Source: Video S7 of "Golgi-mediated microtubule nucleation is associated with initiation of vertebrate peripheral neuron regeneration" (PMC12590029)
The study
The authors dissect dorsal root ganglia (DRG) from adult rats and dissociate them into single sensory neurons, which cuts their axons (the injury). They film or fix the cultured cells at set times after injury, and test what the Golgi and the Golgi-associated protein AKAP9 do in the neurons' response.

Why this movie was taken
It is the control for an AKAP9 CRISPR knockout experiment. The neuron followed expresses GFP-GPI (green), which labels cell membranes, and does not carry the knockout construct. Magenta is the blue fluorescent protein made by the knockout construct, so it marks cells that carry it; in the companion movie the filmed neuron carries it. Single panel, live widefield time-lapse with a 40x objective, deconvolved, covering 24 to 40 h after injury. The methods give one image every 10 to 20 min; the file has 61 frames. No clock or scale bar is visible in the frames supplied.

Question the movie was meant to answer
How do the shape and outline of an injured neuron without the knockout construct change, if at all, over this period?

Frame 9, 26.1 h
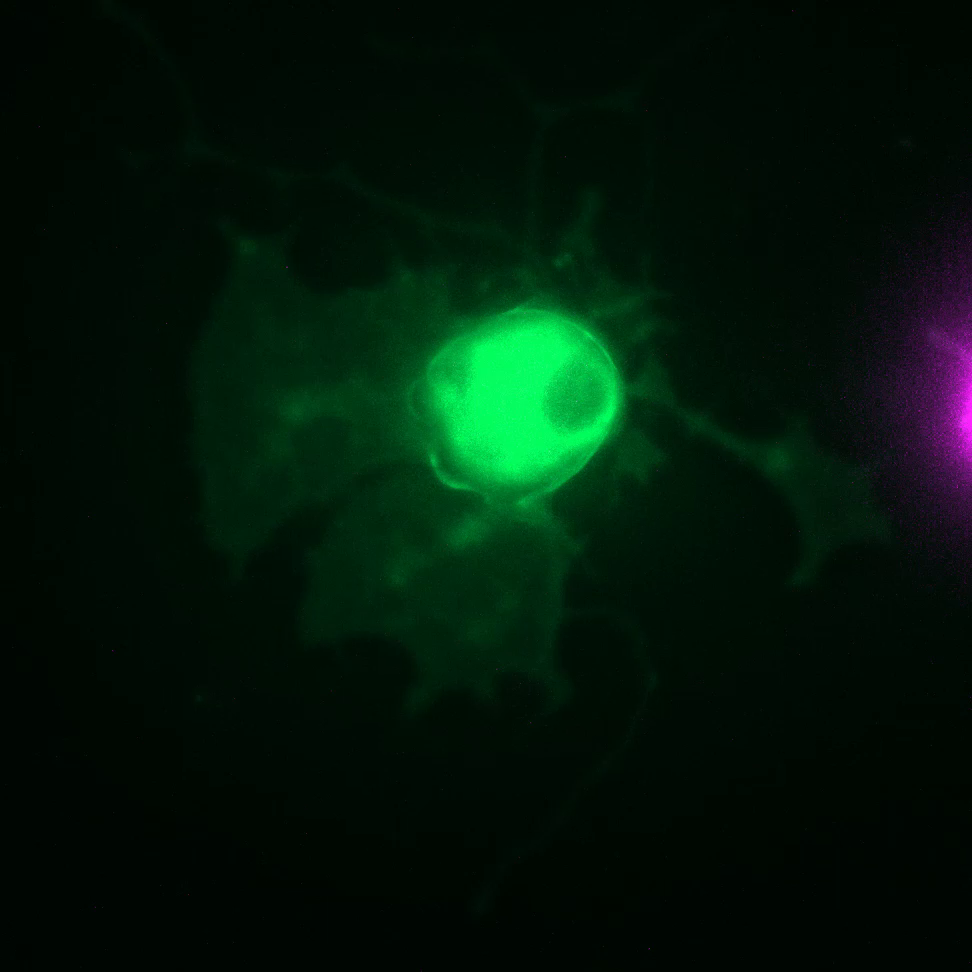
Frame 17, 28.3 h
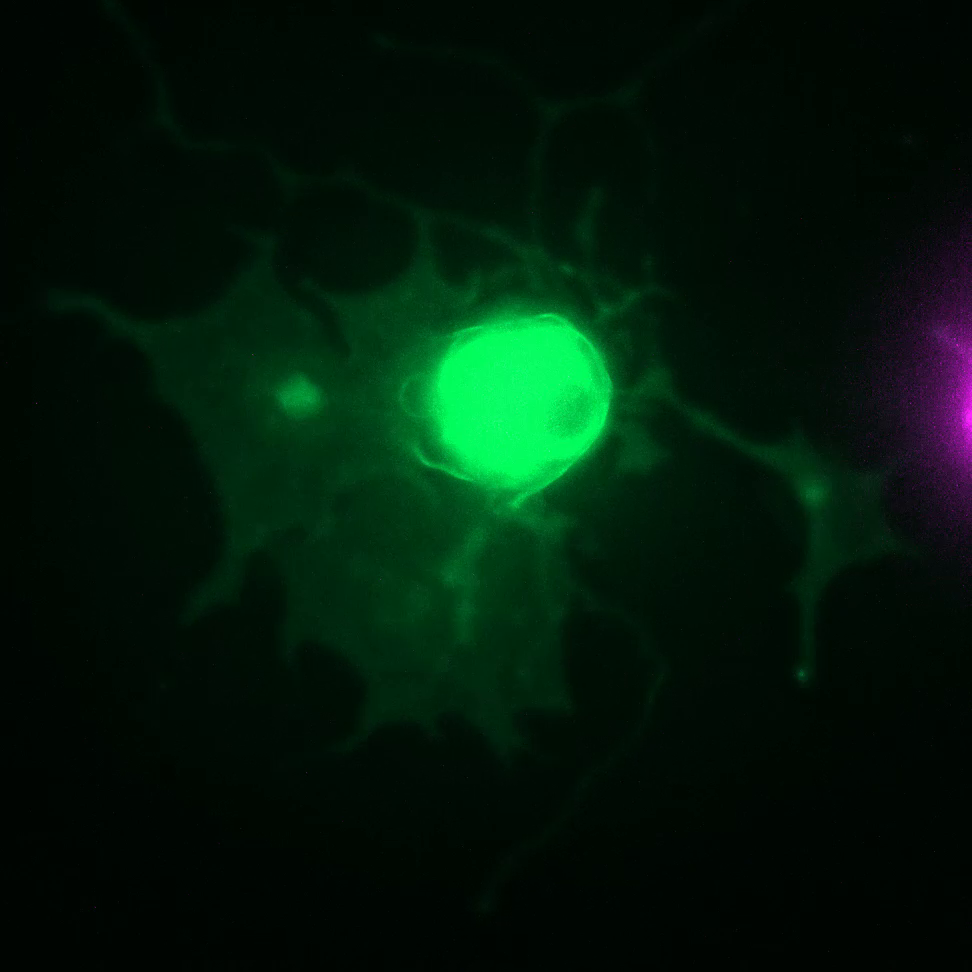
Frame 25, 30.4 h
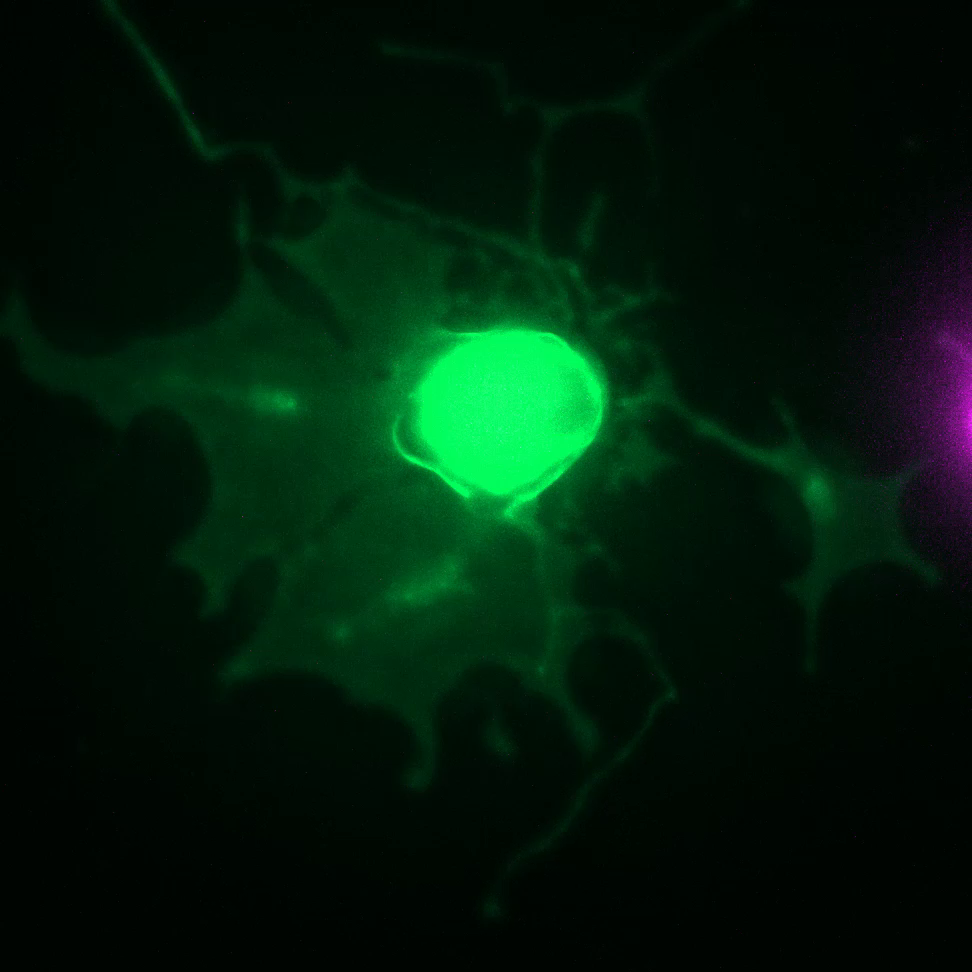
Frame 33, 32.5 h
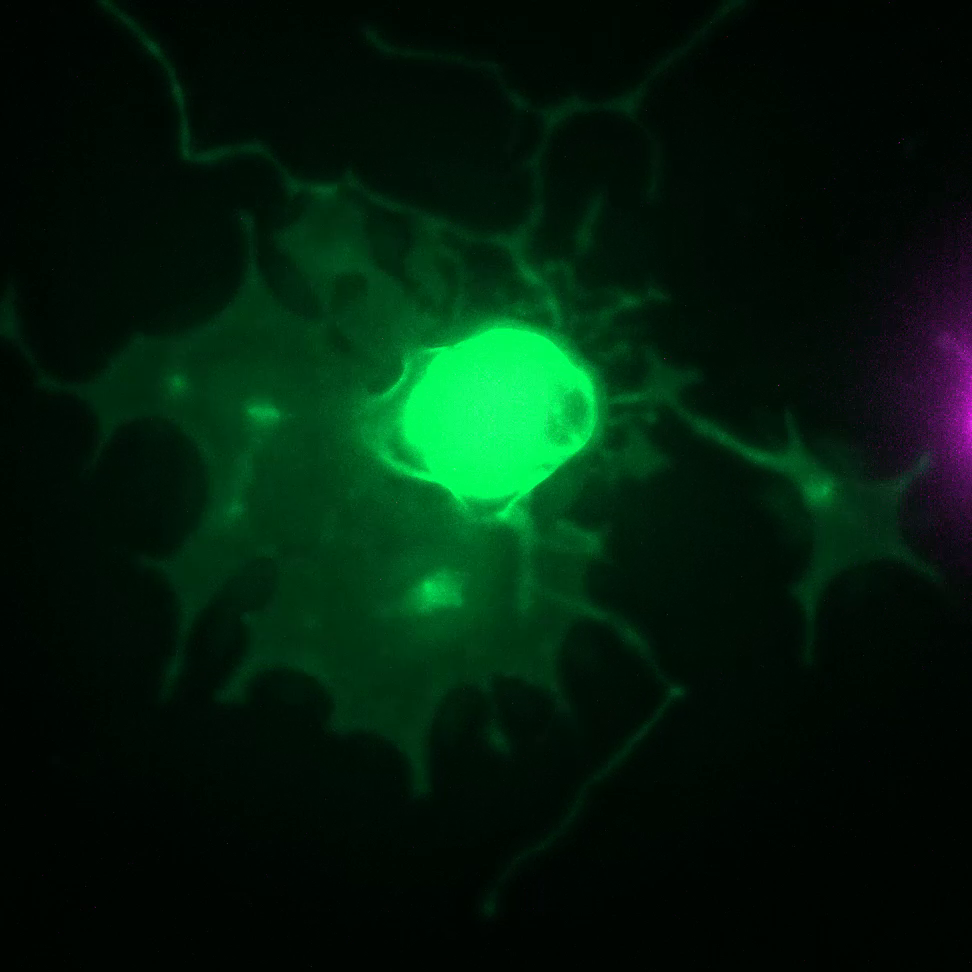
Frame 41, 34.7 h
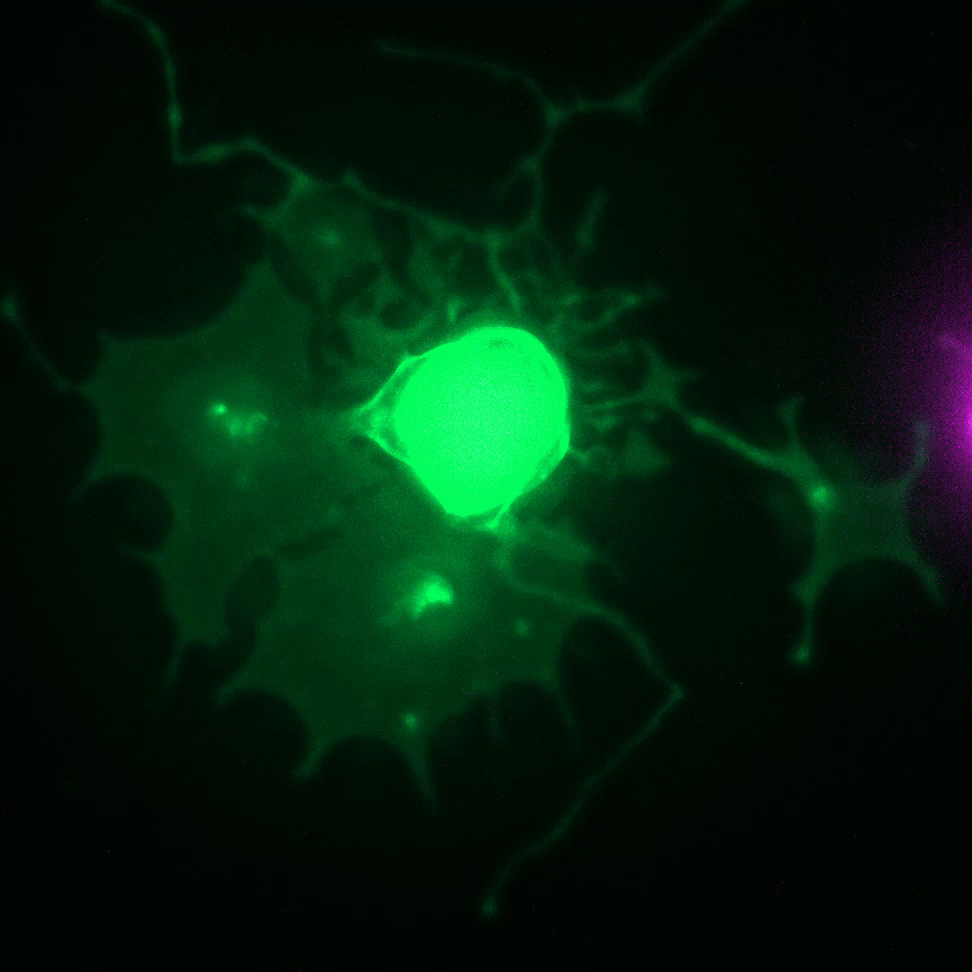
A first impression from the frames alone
Each spread unit carries its own focus: separate flat cells with their own Golgi, or dispersed Golgi or recycling foci in one neuron. Seen: the first and lower sheets and the growth cone each hold one dominant compact GFP-GPI focus for most of the movie. The upper sheet gains one at about 31.7 h. Clefts separate the first, lower and upper sheets for hours, and an outline between the first and lower sheets remains late. Known: GPI-anchored cargo passes through the Golgi, and a flat non-neuronal cell usually has one juxtanuclear Golgi. Satellite glia and Schwann cells commonly accompany dissociated DRG neurons. Inference: the skirt could be several labelled glial cells around one neuron. In that case the roughly 1.8-fold area gain would not be growth of this neuron. If the sheets do belong to the neuron, one mobile secretory or recycling focus per protrusion would suggest decentralised Golgi-related membrane, which bears directly on a study of a Golgi protein. The two readings give the movie opposite meanings. No clear nucleus is visible in any sheet, and this leaves the matter open.

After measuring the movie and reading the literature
Bright membrane clusters inside flat neuron sheets
In one filmed nerve cell, the flat sheets around the cell body each gather a bright, shape-shifting membrane cluster, and matching brightness in all the sheets suggests, without proving it, that they are parts of one neuron rather than separate support cells; what the clusters are made of is untested.

First, the limits: this is one cell in one movie. No nuclear, glial, neuronal, Golgi or endosome marker and no bleaching test exists for it. What the bright foci are is therefore untested, and whether the sheets belong to the neuron is inferred.

An injured rat sensory neuron, labelled on its membranes with GFP-GPI, spreads flat sheets around its cell body between 24 and 40 h. The first reader saw one compact focus per sheet and asked whether the sheets were separate glial cells, each with a Golgi, or protrusions of one neuron.

Foci are seen in 4 of 4 units at some time, about 2-4 times above the surrounding sheet. They are not steadily single: by threshold, exactly one focus was found in 37% of frames in the left region and 48% in the lower. The left focus starts as a streak from the cell body, rounds up, stretches, splits, rejoins and moves inward. The lower one is a branched streak for hours before condensing.

The glial reading can be probed, because separately transfected cells should differ in brightness. The brightness step at the outer edge of left and lower sheets agrees within about 12% from frame 9 to 61 while both roughly double. The growth cone stays at 0.78-1.03 of the left sheet, and the upper sheet is similar after about frame 25. No doubled band marks the contact, and no nucleus-like disc persists. In control Video S9, 2 of 2 similar sheets narrow into neurites. Against this, frame-to-frame changes correlate weakly (0.16-0.24), a hollow sits beside the left focus in frames 8-9, and cultures contain glia with compact Golgi clumps. I put one neuron at about 75%.

In the one Golgi-marker neuron viewed, Golgi forms a ring around the nucleus with only rare peripheral spots. This argues against a Golgi in each sheet without excluding it here. Streaking and splitting fit moving post-Golgi or endosomal membrane, known in growing axons (review), but thick or folded membrane is not excluded.

The pattern does not repeat: 0 of 5 movies opened, two of them testable. S9 sheets hold scattered puncta (0 of 2), and S1 has only clusters at growth-cone tips.

The source paper prints this cell in Fig 5C with the foci visible but unremarked. The finding is a real, unidentified feature of one cell, most likely a case of known membrane traffic in growing processes. The brightness comparison modestly supports the authors' use of this cell as one regenerating neuron.

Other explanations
1. Separate labelled glial cells, each with its own Golgi: about 15%. For: non-neuronal nuclei with compact GM130 clumps beside neurons; whole suspension electroporated; brief hollow beside the left focus (frames 8-9); hours-long clefts. Against: similar brightness in 4 of 4 units, streaks from the cell body, no persistent nucleus, a focus also in a growth cone on a stalk. Needs nuclear and glial stains: untested.
2. Golgi elements or outposts in the neuron's sheets: about 12%. For: GPI cargo passes through Golgi (established knowledge); rare small peripheral Galt7 spots in the 1 Golgi-marker neuron viewed. Against: nearly all Galt7 in that neuron is perinuclear, and GM130 is mainly somatic in the fixed cells shown. Needs a Golgi marker in this cell: untested.
3. Thick cytoplasm, ruffles or folded membrane without an organelle: about 25%. For: widefield membrane label, no z-stack. Against: peaks 2-4 times the plateau that last for hours. Not excluded.
4. Imaging artefact (focus, splice, saturation, deconvolution): under 5%. Frames 1-4 are poorly focused on the sheets, but the foci change shape independently of the soma and are seen unsaturated.
The one-neuron figure (75%) concerns the sheets; rivals 2 and 3 are compatible with it.

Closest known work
Nearest opened: PMC7918155 (passages), a review: Rab11 and other endosomes support axon growth and regeneration, and conventional Golgi is lacking in neuronal processes. Same: post-Golgi membrane in growing processes. Left as new: hours-long, streak-to-cluster GFP-GPI foci in broad sheets around the cell body of an adult DRG neuron, in one cell and of unknown identity.
Not opened, openings only: PMC3337222, membrane addition and local retrieval in growth cones, at single-vesicle level; PMC3817099 and PMC4860833, Rab11/L1 vesicles and plasmalemmal precursor vesicles at growth cones; PMC7726432, dendritic Golgi outposts, the rival reading.
Source PMC12590029 (opened) shows the cell without comment on the foci. The search was small (six queries).

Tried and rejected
Nucleus search by local contrast: only a two-frame hollow in the left sheet; a weak test in a thin membrane-labelled sheet, though the neuron's own nucleus is visible early. Trend correlation between units: dominated by shared brightening, and frame-to-frame changes hardly correlate, so not used as proof. Lower-sheet values at frames 5 and 7 rejected because segmentation filled the background. Automated growth-cone focus counts rejected because they count protrusions. One focus per sheet as a general rule: rejected, S9 shows 0 of 2.

